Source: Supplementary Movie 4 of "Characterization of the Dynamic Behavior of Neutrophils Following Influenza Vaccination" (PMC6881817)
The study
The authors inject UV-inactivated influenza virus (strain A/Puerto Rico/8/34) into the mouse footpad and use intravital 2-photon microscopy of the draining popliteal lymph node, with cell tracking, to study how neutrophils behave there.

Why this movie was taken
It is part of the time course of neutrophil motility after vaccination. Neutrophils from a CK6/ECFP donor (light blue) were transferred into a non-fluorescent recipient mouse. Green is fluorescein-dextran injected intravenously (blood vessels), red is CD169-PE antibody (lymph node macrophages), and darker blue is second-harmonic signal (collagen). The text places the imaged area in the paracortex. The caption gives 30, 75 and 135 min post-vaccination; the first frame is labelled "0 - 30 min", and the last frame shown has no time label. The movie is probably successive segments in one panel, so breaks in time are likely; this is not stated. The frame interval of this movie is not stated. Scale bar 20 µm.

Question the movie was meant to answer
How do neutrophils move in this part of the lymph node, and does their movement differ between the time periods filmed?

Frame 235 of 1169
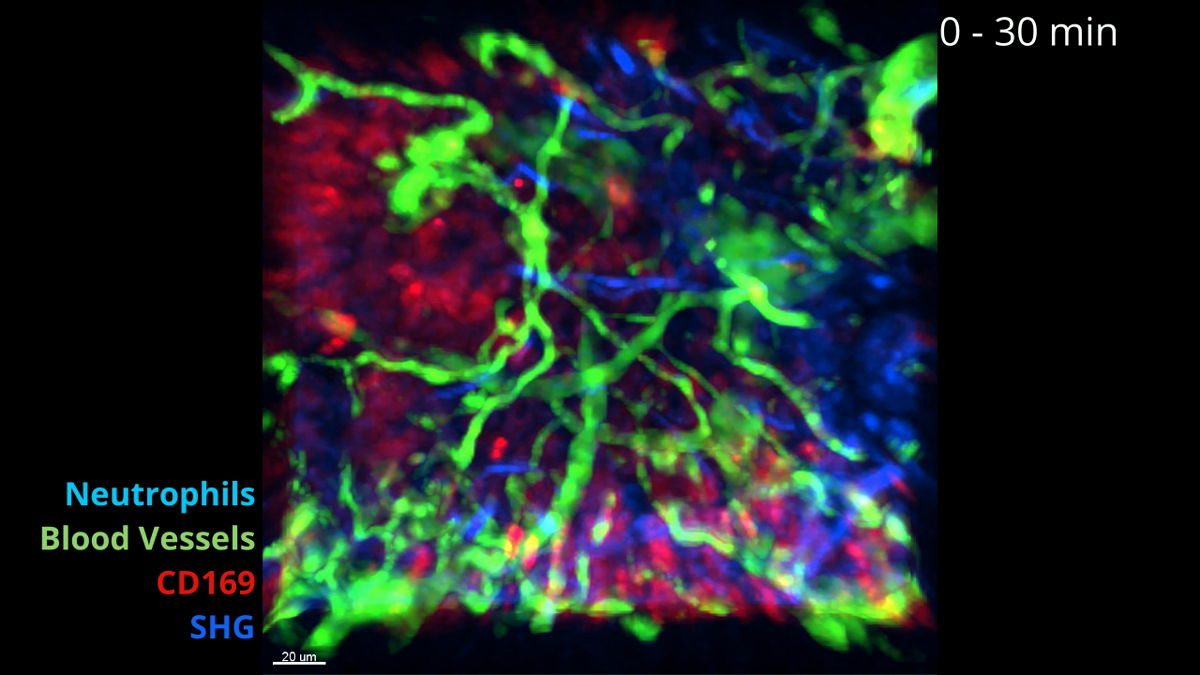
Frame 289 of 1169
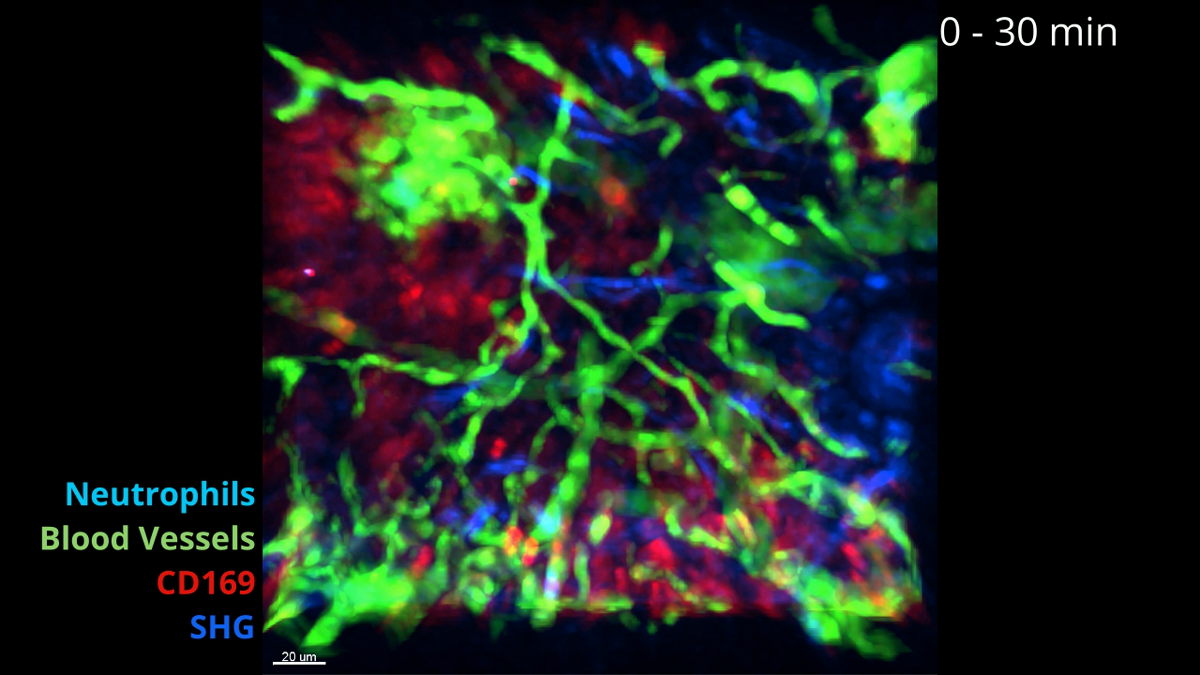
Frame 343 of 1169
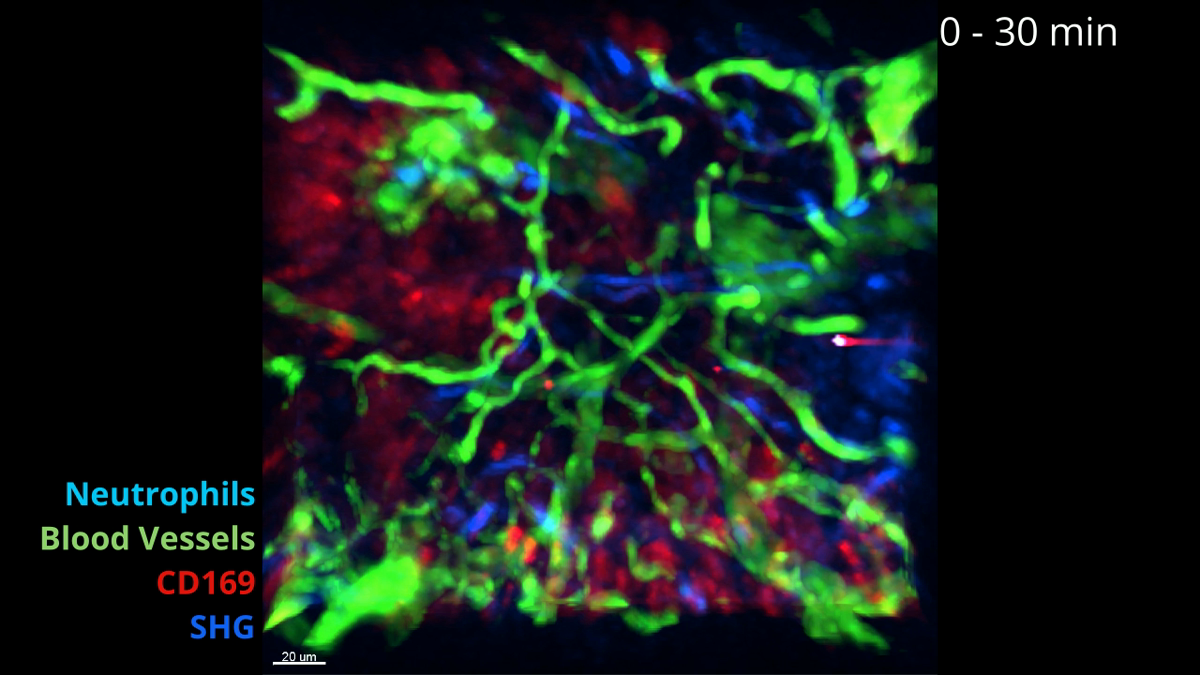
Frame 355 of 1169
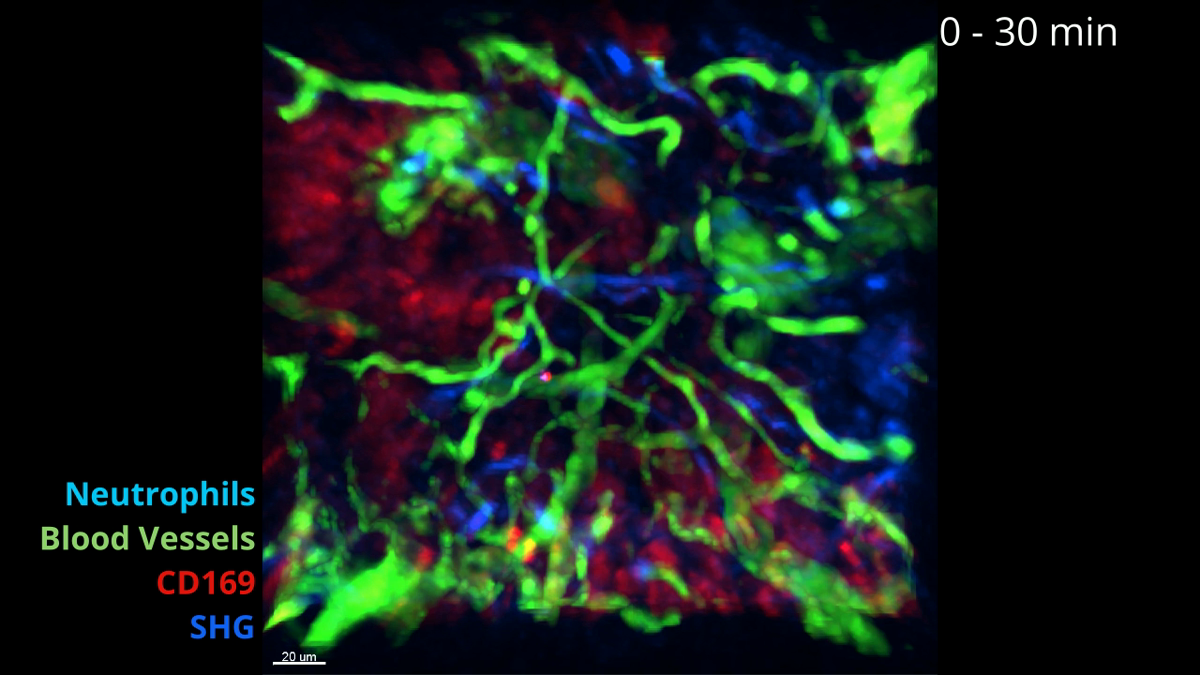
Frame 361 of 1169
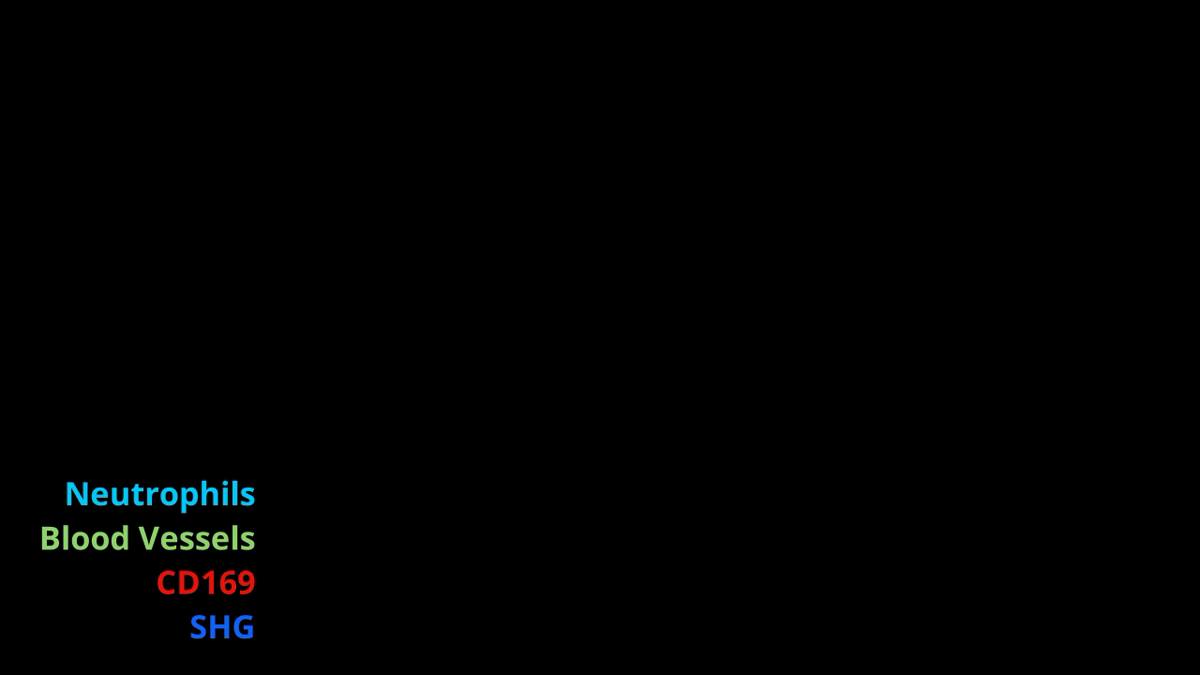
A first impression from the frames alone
Local dextran spill precedes the first neutrophils at the same spot. Seen: lobed dextran patch grows by 234-288, ECFP-bright bodies appear within it (clear by 341-343), and the patch dims and fragments by 355 while other vessels stay sharply outlined. Known: in inflamed muscle, brief local leaks coincide with neutrophil entry. Inference: a transient extravasation hotspot. The order, leak first and cells second, is notable. Laser injury, or filling of a convoluted venule, remains possible.

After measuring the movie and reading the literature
A lymph-node vessel leaks, then neutrophils gather there
In one vaccinated mouse lymph node, one small vessel leaked blood tracer for several minutes and later regained its shape; a few labelled neutrophils appeared there after the leak began, but this single event cannot show what caused it or that the cells had left the vessel.

What cannot be decided. There is no sham node, endothelial label, host-neutrophil label or depth information. Cause, true cell order and exit from the vessel are therefore untested. Everything below concerns 1 leak in 1 vessel of 1 node.

What is seen. The bend of a thin vessel has a smooth outline in the first three stacks. Cell-sized bulges appear at frames 201-213, a faint haze by 231, then an abrupt spread from 255 to a peak at 279. Signal in previously dark tissue rises from 16 to 89 and falls to 35, while a nearby control area only declines. Drift is below one pixel. The mottled texture suits plasma spreading between packed cells, and the original tube is back in the next segment, which argues against a hidden convoluted venule. A true local leak is about 90% likely.

The neutrophils. Compact blue bodies appear in the spill at 257-263, then brighten, move and increase to about four or five. With collagen excluded, 21 of 49 late detections lie in 9.2% of the usable area, though these are repeat sightings of few cells. Three results weigh against the first reader's fuller story. Seventeen of the 21 detections overlie the vessel's old footprint, so exit is not shown. The first bulges lead the first labelled cell by about ten stacks, but the large spread coincides with its arrival. Host neutrophils are invisible and could have come first; a donor cell was already elsewhere in the field by 231-243.

Afterwards. The arch dims, breaks and later refills, and yellow-brown puncta collect beside the bend. Other vessels also fragment and dim, so a plug is unproven.

Cause. Injury, including photodamage, is at least as likely as inflammation. The same detector finds no other comparable leak in the later segments or in 0 of 3 other movies, only one of which uses the same tracer. Laser damage in a lymph node follicle is known to attract neutrophils. Against photodamage, no flash marks the onset.

Literature. The source paper's Figures 1, 4 and 5, Supplementary Figure 2 and the searched text do not report the leak; Figure 4B shows the vessel before it. Local, transient leaks with neutrophils nearby are known in inflamed muscle. Only the lymph node setting and the order of labelled cells are left as new, in a single event.

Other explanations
1. Filling of a convoluted venule: about 5%. For: lobed, bright start. Against: no such lumen before or after, mottled haze, original tube returns.
2. Photodamage or microhaemorrhage: about 50% as the cause. For: 1 site only, blebs, later cell gathering; deliberate laser damage in a lymph node follicle draws neutrophils. Against: no flash at the bend at onset; the nearest speck, (377,189) at 213, follows the first bleb, and specks are scattered over the field. Laser power is not given.
3. Unlabelled host neutrophils opened the wall first: about 25%, part of the inflammatory 40%. Only donor cells carry ECFP. This would reverse the claimed order. Not testable here.
4. Order explained by general donor-cell arrival or by cells held in the vessel: about 30%. For: a labelled cell is in the upper right by 231-243, and most spill bodies overlie the old vessel. Against: clustering at one spot.
5. Bleed-through or drift: under 5%.

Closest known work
Nearest, opened: PMC5976979, two-photon imaging of fMLP-treated cremaster venules. Same: local, transient leakage, with neutrophil recruitment only near the leak. Differs: muscle; the authors suggest neutrophil adhesion induces a delayed leak, whereas here blebs precede labelled cells.
PMC4401519 (opened in part): neutrophils enter lymph nodes by high endothelial venules, avoid follicles, but swarm into a follicle after deliberate laser damage. Same: organ, and injury draws neutrophils. Differs: deliberate damage; no spontaneous leak in the passages read.
Abstract only: PMC3197572, laser-ruptured brain vessel with local inflammation; PMC4737874, endothelial pores normally prevent leakage during leukocyte exit; PMC7190919, local leakage changes neutrophil trafficking; PMC6456621, extravasation hotspots.
LEFT AS NEW: only the lymph node setting and the leak-before-labelled-cell order, in 1 event.

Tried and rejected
Leak detector on Movies 1, 6 and 8: larger hits were a scene change, a brightening vessel and edge signal. Search for a laser flash at onset: scattered specks only. The first two blue-body detectors counted falling collagen signal as cells; a third still included some collagen and is replaced by a check. Upper-vessel widening (13.5 to 17-19 px) was not used because brightness rises and clips at the same time. Vessels in the upper right also fragment, and total bright vessel area falls from 78,379 px at 279 to 15,113 at 737, so the arch break is not unique and does not show a plug.

